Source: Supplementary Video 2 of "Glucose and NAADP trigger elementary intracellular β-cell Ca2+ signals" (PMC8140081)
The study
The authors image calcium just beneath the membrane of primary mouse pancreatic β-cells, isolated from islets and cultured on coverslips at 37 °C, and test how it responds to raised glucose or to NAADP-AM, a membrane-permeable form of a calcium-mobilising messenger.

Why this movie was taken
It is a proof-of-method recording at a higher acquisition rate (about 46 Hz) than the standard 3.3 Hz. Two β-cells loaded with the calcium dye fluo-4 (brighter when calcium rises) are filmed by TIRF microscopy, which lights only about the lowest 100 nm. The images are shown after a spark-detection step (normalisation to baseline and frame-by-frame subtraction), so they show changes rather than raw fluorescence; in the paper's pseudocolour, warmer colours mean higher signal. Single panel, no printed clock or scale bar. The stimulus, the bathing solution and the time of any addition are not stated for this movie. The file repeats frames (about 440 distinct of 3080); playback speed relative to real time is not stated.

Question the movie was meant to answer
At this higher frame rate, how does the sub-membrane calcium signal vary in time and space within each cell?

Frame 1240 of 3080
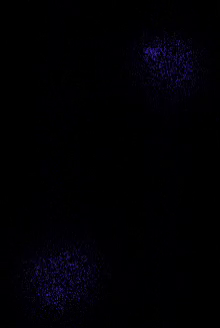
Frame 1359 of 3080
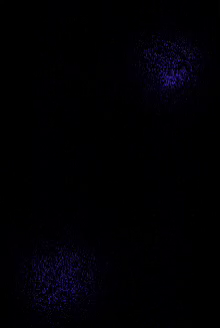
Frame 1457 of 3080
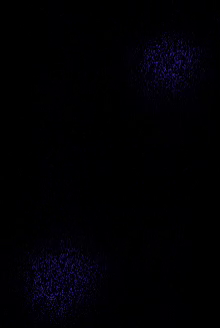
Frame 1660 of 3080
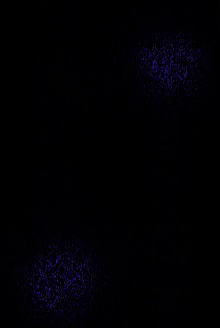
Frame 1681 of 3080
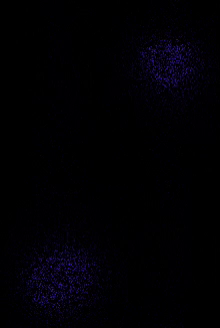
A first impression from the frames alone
Wide sub-membrane calcium falls begin and end within one image, with no matching rise before them. Seen: a domain half a footprint or more across goes dark in one distinct image and is speckle in the next. At 1195, 2437, 2653 and 2821-2822 no rise of similar place and width was noted just before. Known: diffusion and pumping should clear a wide calcium domain with a decaying tail, and a short flash should brighten it first. Inference: calcium, or dye in the TIRF layer, may climb too slowly to show after subtraction and then drop when many channels close. Alternatives are basal membrane lifting away and staying away, a dye-free organelle entering the layer, or the processing sharpening or clipping a softer decline. If the falls are real calcium events, they are an 'off' signal larger and faster than the rises that should feed it.

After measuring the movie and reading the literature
Dark discs are probably calcium rises shown inverted
In this one recording of two beta-cells, the dark discs that flash for a single image are real, but they are most likely sudden calcium rises turned black by subtracting the later frame from the earlier one, not sudden falls.

The decisive test, a raw fluo-4 trace inside a disc, cannot be run: the raw stack is not available and the Methods do not give the order of subtraction. Matching the published raw trace to the movie also failed. What follows is therefore a strong inference from one recording of two cells.

The first reader saw wide patches of submembrane calcium signal go black for one image, and read them as falls that no rise had fed. The patches are real, in 2 of 2 cells: 87% of the small cell is dark at frame 1195, 58% of the large cell at 2437. None of 66 discs was bright in the same place one image earlier.

The reading as a fall does not hold up well. The paper's unsubtracted 46 Hz traces, for two cells, jump up within one or two points and decay over many; I see no isolated drop (Fig. S5g). The panels above, labelled as one event, run from a wide dark wedge to a compact bright spot to wider, dimmer spots. That order makes sense if each picture is the earlier frame minus the later, cut off at zero: onset black, decay bright. Frame 151 resembles the wedge and 157 the last stage, which suggests that the file omits images between.

The movie's time order agrees. Signal in the disc's place is higher after than before in 47 of 66 discs, significant in each cell. Bright domains are followed by darkness in 0 of 88. In simulation the inverted order gives this brightening in 10 of 10 settings; the usual order gives dimming in all 9 settings that produced discs.

Some measurements go against me. Nineteen of 66 discs lack the later brightening, including 1321 and 2437, and for the small cell's wide discs it is 7 of 13 (p=0.19). Two large-cell discs, 1045 and 1069, have brightness two images earlier. Simulated point releases never blackened more than 30% of a cell, and gave bright areas wider than dark ones, unlike the movie. Broad sources did reproduce both disc width and the dark-over-bright width.

Seen: the discs, their one-image life, and the weak brightening after. Inferred: the inverted sign and the omitted images. Untested: what makes the onset so wide. A broad onset, about 4-8 micrometres in one image, is the only part with biological interest, and clipping exaggerates it. Video 1 is only a weak control. The underlying events are already in the paper's Fig. S5, so the 'off' signal is most likely a display inversion.

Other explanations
(a) True abrupt falls, usual sign: about 6%. For: black would normally mean a decrease; dark:bright image ratio fits some usual-sign point-source runs. Against: no such step seen in S5g, S5b-f order, brightening after discs, darkness after 0 of 88 bright domains. (b) Usual sign, discs being decays of rises lost in omitted images: about 5%. For: images probably are omitted, and large simulated events give such discs. Against: these are followed by 0.84-0.92, not 1.10, and are narrower than bright domains. (c) Usual sign played backwards: about 2%. Against: it predicts the dimming before discs, not brightening after; not simulated separately. (d) Membrane lift or a dye-free organelle entering the layer: about 1%. Against: it needs a downward raw step, not seen in S5g; discs fall on about 10 and 11 places in the two cells (8 px grouping). No calcium-insensitive dye was imaged, so not directly tested. (e) Noise, compression or lamp: under 1%; discs are deep (0.25) and local.

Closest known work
Nearest, opened: PMC8140081, the source itself; S5a-g already holds the raw events and the dark-then-bright order. It does not explain the dark image. Opened at passages: PMC9971896, TIRF calcium puffs in HEK cells with a rising phase and separately regulated decay; not beta-cells, no inverted difference image. Not opened (title and opening only): PMC9996433, puff duration about 25-30 ms at half-maximum; PMC4452347, subtraction of consecutive TIRF frames to find fusion onsets. No paper on wide abrupt submembrane falls appeared in one search for them. Left as new: only the note that this movie's dark discs are probably onsets with inverted sign.

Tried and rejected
Duplicates or loops among kept images: none, so the stated count of about 440 distinct images is too low. Aligning S5g rises, read by eye, with dark or bright trains, forward and reversed and with both cell assignments: no better than shuffled. Dark ring around focal bright spots as a diffusion sign: only 4 of 25, so not used. The first weak-event simulation gave no usual-sign discs; stronger ones did, so absence of discs is not used as evidence. My earlier statement of over 20 dark sites per cell was wrong: 10 and 11.

